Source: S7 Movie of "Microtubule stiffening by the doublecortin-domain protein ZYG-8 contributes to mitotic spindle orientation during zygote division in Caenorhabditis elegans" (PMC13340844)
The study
The authors perturb ZYG-8, the only Doublecortin-family microtubule-binding protein of the worm Caenorhabditis elegans, by RNAi, overexpression or a temperature-sensitive mutation, zyg-8(or484ts). They film the first division of the one-cell embryo to test what ZYG-8 does to microtubules and to the mitotic spindle.

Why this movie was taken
It is the untreated comparison for the temperature-sensitive mutant, at the restrictive temperature (25 °C is the temperature given for the mutant). It shows one live embryo during anaphase. All microtubules carry GFP::TBB-2 (a fluorescent beta-tubulin), shown in white on black; astral microtubules are those radiating from the spindle poles. Single panel, super-resolved confocal, spindle plane. The methods give 1.962 s per frame, so 53 frames would span about 100 s; playback is 10 times accelerated. Pixel size is given as 0.115 µm, if the file was not rescaled. No clock or scale bar is visible in the two frames checked.

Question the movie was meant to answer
What shape do astral microtubules have, and how do they and the spindle behave, in an untreated embryo at this temperature?

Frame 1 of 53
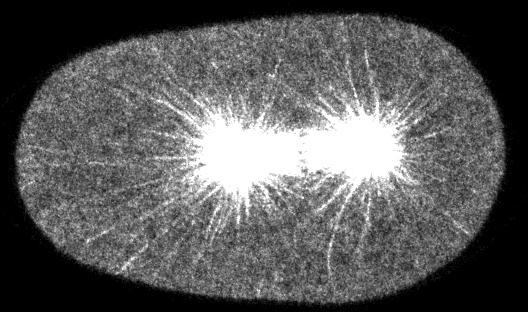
This is a one-cell *C. elegans* embryo dividing for the first time, with its microtubules marked by GFP::TBB-2. Two centrosomes nucleate both the spindle, which holds and separates the chromosomes, and the astral microtubules, which grow out through the cytoplasm to the cortex. From other work, cortical dynein pulls on these asters, more strongly at the posterior, so the spindle moves off centre, elongates and often rocks in anaphase. Astral microtubules must therefore be long and stiff enough to reach the cortex and bear force. This untreated embryo sets the baseline for asking whether losing ZYG-8 alters their shape or the spindle's behaviour.

The spindle is bipolar, lies near the long axis and already sits nearer one end, presumably the posterior. It is still short, about a quarter of the embryo's length from pole to pole. A thin tubulin-poor band crosses its middle, probably where chromosomes exclude microtubules, which suggests a cell close to anaphase onset; saturation hides the rest of the spindle interior. Most astral microtubules radiate nearly straight. A few bend gently, including a long one beside the posterior aster, and some segments lie near the cortex. Fibres that seem to end midway may simply leave the focal plane.

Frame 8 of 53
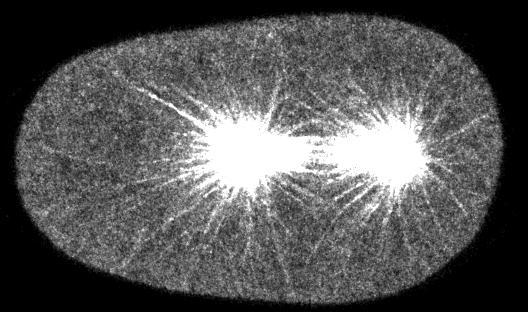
The spindle has entered anaphase and is elongating, mainly because the posterior pole moves outward. Over about 14 s that pole advances toward the posterior cortex by roughly 5% of the embryo's length, while the anterior pole drifts slightly the same way. The spindle therefore lengthens and shifts posteriorly at once, as expected if cortical dynein pulls harder on the posterior aster. The midzone widens and thins into a few strands joining the half-spindles, probably central-spindle microtubules left between separating chromosomes, which are unlabelled. In the last 8 s or so the posterior pole also moves steadily toward one lateral cortex, by nearly 2% of embryo length, which turns the spindle axis by about 5°. This may be the start of rocking, but one small swing does not establish it.

Astral microtubules stay mostly straight as the asters move. The bent fibre beside the posterior aster looks straighter within one frame and is then lost, through shrinkage or by leaving focus. A bright, straight anterior fibre, perhaps a bundle, persists for several frames, and a gently curved posterior one now nears the cortex. Fibres from the two asters also cross beside the midzone.

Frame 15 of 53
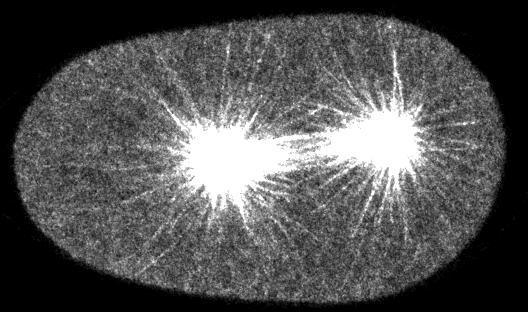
The spindle begins to rock while it continues to elongate. The posterior pole completes the small sideways shift that began earlier, about 2.5% of embryo length in all, then reverses and is carried about 3% toward the opposite lateral cortex, mostly over the last 8 s. The anterior pole shifts slightly the other way, so the axis tilts by 7–8° and the midzone strands now run obliquely between the half-spindles. This reversal suggests that the net cortical pull on the posterior aster has switched sides. Over about 14 s the anterior pole now supplies the lengthening, moving anteriorly by 2–4% of embryo length, while the posterior pole advances briefly and then gives that back.

Astral microtubules remain mostly straight and turn over within seconds. The bright anterior fibre shortens and fades. Another anterior fibre reaches the lateral cortex while straight, then bows by about 30° within two frames while its far end stays at the cortex and the aster moves anteriorly; it then fades. It may be bent between a held tip and the moving aster, or growing against the cortex, though two overlapping fibres could look similar. A long posterior fibre, on the side the pole moves toward, bends gently, then straightens. A sharp angle between the asters may be fibres crossing rather than one kinked microtubule.

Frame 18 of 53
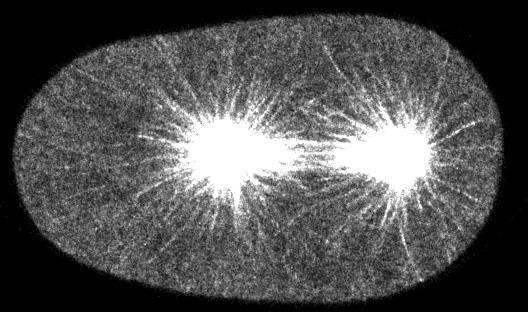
The spindle reverses its sideways swing again, which makes rocking a firmer reading. In about 6 s the posterior pole returns across the embryo by roughly 3% of embryo length, moving in every frame, while the anterior pole shifts slightly the opposite way. The axis rotates back to nearly the embryo's long axis, and the midzone strands realign. The posterior pole also resumes its outward advance, by about 2% of embryo length, so elongation continues during the swing. From other work, cortical dynein pulling against a centring force can produce such oscillations; the net pull has probably switched sides here.

Ahead of the moving pole, an astral microtubule reaches the lateral cortex with a gentle bend. It could be compressed as the pole approaches, or its tip could be held or pulled by the cortex. On the side left behind, the bright fibre loses its visible link to the aster, then disappears, by shrinking or leaving focus. Most other astral microtubules stay nearly straight, with a few gentle curves near the posterior cortex.

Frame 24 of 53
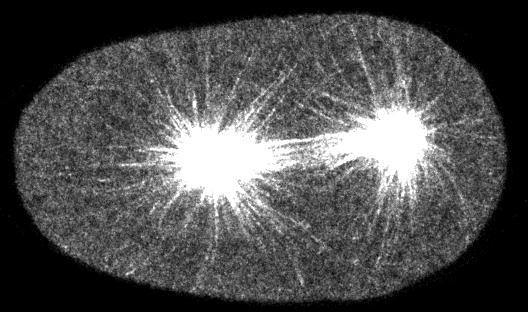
The spindle keeps rocking, and the swings are getting wider: the posterior pole continues its earlier swing for about 4 s, stops, then crosses the embryo toward the opposite lateral cortex. The return covers 4–5% of embryo length in roughly 8 s, fastest in the last two intervals. The anterior pole ends displaced the other way, so the axis and midzone strands tilt again. Successive extremes are about 10 s apart, suggesting a period near 20 s. Cortical dynein pulling has probably switched sides again. Elongation continues, by about 3% of embryo length, and the anterior pole supplies it: that pole moves outward by nearly 3%, while the posterior pole ends about as far out as it began.

The bent astral microtubule noted earlier straightens while the pole still approaches its cortex, then is lost, which argues against sustained compression. A bright, nearly straight fibre appears on the opposite side around the reversal, persists for a few frames as the pole moves toward it, then fades. It could bear pulling force, but tension is not measured here. Behind the pole, a few fibres curve gently, perhaps from drag or cortical anchoring.

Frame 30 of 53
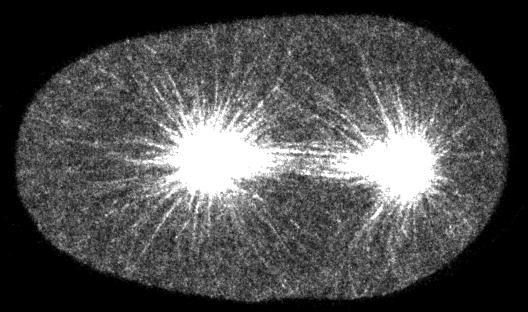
The spindle keeps rocking, completing one swing and reversing again. The posterior pole continues toward its lateral cortex for about 4 s, slows, then comes back across the embryo by about 6% of embryo length in roughly 8 s, mostly in the last three intervals. The axis rotates by 7–8° from its peak tilt to near the long axis, and the midzone strands realign, so they stay attached throughout. Turning points about 12 s apart fit a period of roughly 20–25 s. Elongation is slow, about 2% of embryo length or less. In the last few seconds one lateral cortex, level with the midzone, begins to flatten into a very shallow dent, less than 1% of embryo length deep.

Around the reversal, a bright, gently curved astral microtubule extends toward the cortex on the side the pole then approaches. It persists for a few frames, then is lost. A similar fibre appeared at the previous reversal, which fits cortical dynein gaining the upper hand there but does not show force. Behind the pole, long astral microtubules stay nearly straight, while fibres facing the midzone steepen as the pole swings, with slight curvature. I see no sustained buckling.

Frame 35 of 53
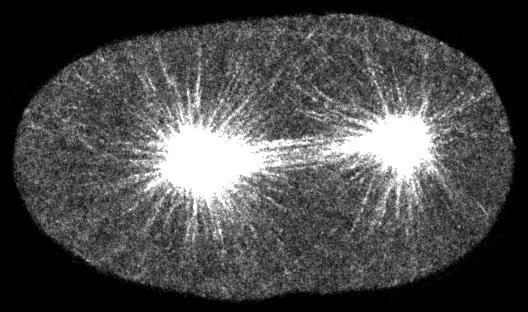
The spindle keeps rocking: the posterior pole ends one swing within about 2 s, then returns across the embryo toward the opposite lateral cortex. It covers about 5% of embryo length in roughly 8 s. The axis crosses the long axis and tilts about 5° the other way, and the midzone strands tilt with it. This turn comes about 10 s after the last, again fitting a period near 20 s. The anterior pole moves outward by 2–3% of embryo length, so it supplies most of the slow elongation. The shallow dent in the lateral cortex, level with the midzone, persists and reaches about 1% of embryo length in depth, possibly the start of a cleavage furrow.

As the pole swings, a nearly straight astral microtubule reaches the cortex ahead of it and persists for several frames. As before, such contact fits dynein pulling but does not measure it. Fibres facing the midzone become shallower near the aster and bow gently, probably because their outer parts lag through drag or anchoring. A curved fibre behind the pole is soon lost. Most others stay straight, so bending looks mild and transient even during fast swings.

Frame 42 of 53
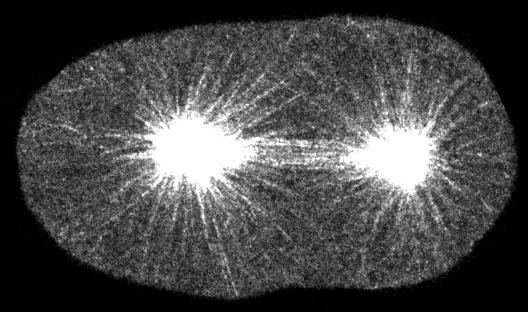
The spindle keeps rocking through a further reversal. The posterior pole finishes its swing over about 4 s, then crosses the embryo by about 5% of embryo length in 10 s, fast at first and slower toward the end. The axis tilts by about 7° before turning back, then passes slightly beyond the long axis; the midzone strands stay continuous and roughly parallel. Turns remain about 12 s apart. Elongation is about 2% of embryo length, mostly by the anterior pole and mostly in the first 6 s; after that pole separation nearly levels off.

At the turn, a bright, slightly bent astral microtubule points toward the side the posterior pole then approaches, as at earlier reversals. Behind the pole, a nearly straight one persists for several frames, then fades. A long, almost straight anterior fibre, perhaps a bundle, grows to the lateral cortex and remains there for several seconds without buckling. Beside it, the shallow cortical dent level with the midzone deepens to 1.5–2% of embryo length, so it is probably an early cleavage furrow.

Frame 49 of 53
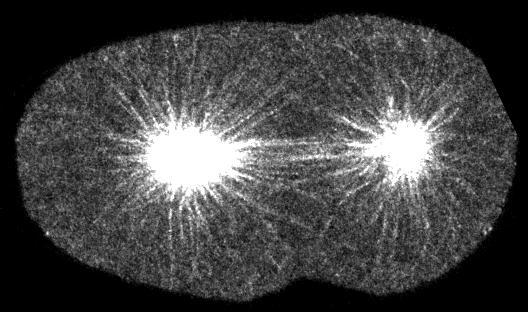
The embryo is starting cytokinesis as spindle rocking weakens. The indentation noted earlier deepens by about 2% of embryo length, and the opposite cortex, level with the midzone, now dents too, so it was an early furrow. From other work, signals from the midzone and asters position the contractile ring. The posterior pole finishes its swing over about 2–6 s, then returns by only 2–3% of embryo length in roughly 8 s, and the axis tilts only about 3° to either side. Net cortical pulling has probably fallen or become more balanced. Elongation is about 1%. Midzone strands stay continuous but look fewer, and the posterior aster's bright spindle-facing side shrinks, probably as half-spindle microtubules disassemble.

The long anterior fibre at the cortex is quickly lost. Another, almost straight, extends toward the opposite lateral cortex and persists for several frames. Posterior fibres facing the midzone bow gently, and one segment briefly curves along the lateral posterior cortex. Most others stay straight.

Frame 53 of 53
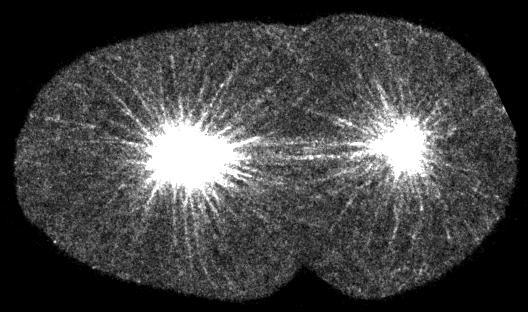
The embryo is now constricting while spindle rocking has nearly stopped. The furrow noted earlier deepens by another 2% or so of embryo length in about 8 s and sharpens into a notch, while the opposite indentation barely changes. In other work, one side of the contractile ring often leads in this embryo. The posterior pole drifts sideways by only about 1% of embryo length, then levels off and begins to turn back, against swings of 5–6% earlier. Pole separation barely grows, so cortical pulling has probably weakened or become balanced. Two main midzone strands still link the half-spindles, probably as central-spindle bundles.

Astral microtubules still turn over within seconds and stay mostly straight. A few curve gently far from either aster, and an apparent bend beside the posterior aster lasts about one frame and could be two fibres. The untreated baseline is therefore long, nearly straight astral microtubules with mild, brief bending, around a spindle that elongates, rocks and settles as furrowing begins.

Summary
In this one-cell embryo, two centrosomes nucleate the spindle and the astral microtubules, which reach toward the cortex. From other work, cortical dynein pulls on these asters, more strongly at the posterior. Times assume 1.962 s per frame. At 0 s the spindle is short, a quarter of embryo length or slightly more, and already off centre, probably near anaphase onset. By about 14 s it is in anaphase, and the posterior pole drives elongation while making a first small sideways swing. From about 20 s the pole reverses repeatedly, so the spindle rocks. Its swings grow from about 2.5% of embryo length to 6–7% near 50–70 s, then shrink to about 3%. Turns are mostly 10–12 s apart, a period of 20–25 s, and about 14 s apart at the end; a frequency near 57 mHz, or about 18 s, was reported in another study of this species (PMC13712525). The anterior pole supplies most of the later elongation. Pole separation reaches about 38% of embryo length by 57 s and 40–43% by 73 s, then nearly levels off. A shallow cortical dent, the early furrow, is visible on one side from just before 60 s and on the other from about 80 s. Rocking weakens by 94 s and nearly stops by 102 s as the furrow deepens. Midzone strands, probably central-spindle bundles, link the half-spindles throughout anaphase.

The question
Astral microtubules in this untreated embryo are long and nearly straight, and they turn over within seconds. Most bends are gentle and brief. The clearest, about 30° in an anterior fibre whose tip stays at the cortex, lasts only a frame or two (frames 11–13), and I saw no sustained buckling, even during fast swings or at the cortex (frames 1, 15, 30, 42). The spindle stays bipolar, elongates, moves posteriorly, rocks through several reversals (frames 11–44) and settles as furrowing begins (frames 49–53). The movie answers clearly for overall shape and spindle behaviour in this embryo, but only partly for single microtubules: saturation hides the asters' interiors, and fibres leave the focal plane. One embryo gives no variability, and this movie alone cannot show what ZYG-8 does. By eye, one mutant movie of the same study (S5) shows more strongly curved astral microtubules, but I did not measure that.

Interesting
1. The posterior aster's bright core becomes smaller than the anterior one (frames 42–53), most clearly on its spindle-facing side. Its centrosome may lose pericentriolar material or microtubules earlier; in other work on this embryo the posterior centrosome disperses before the anterior one, with posterior-biased cortical pulling (PMC13712525). Confidence is moderate: bleaching dims the whole embryo but should affect both asters, while the posterior one could be leaving focus. Unsaturated z-stacks with a labelled scaffold such as SPD-5 would test this, using a tag that does not itself disturb the posterior centrosome (PMC13643532).

2. Bright, fairly straight astral microtubules often point toward the side the posterior pole then approaches, near reversals (around frames 24, 30 and 42). They may carry dynein pulling. Confidence is low, because the examples are few and in one plane. Cutting them by laser at reversals, or tracking contacts near the cortex with and without GPR-1/2, would test it.

3. One side of the furrow leads, starting while the spindle still rocks and ending as a deep notch opposite a shallow dent (frames 30–53). Such unilateral furrowing is known in this zygote, where it needs anillin and is attributed to spindle-independent signals (PMC12013513); whether aster position during rocking also biases the side is a guess. Confidence is high for the asymmetry in this plane and low for its cause. End-on imaging of myosin NMY-2 across embryos, compared with rocking suppressed, would separate these.

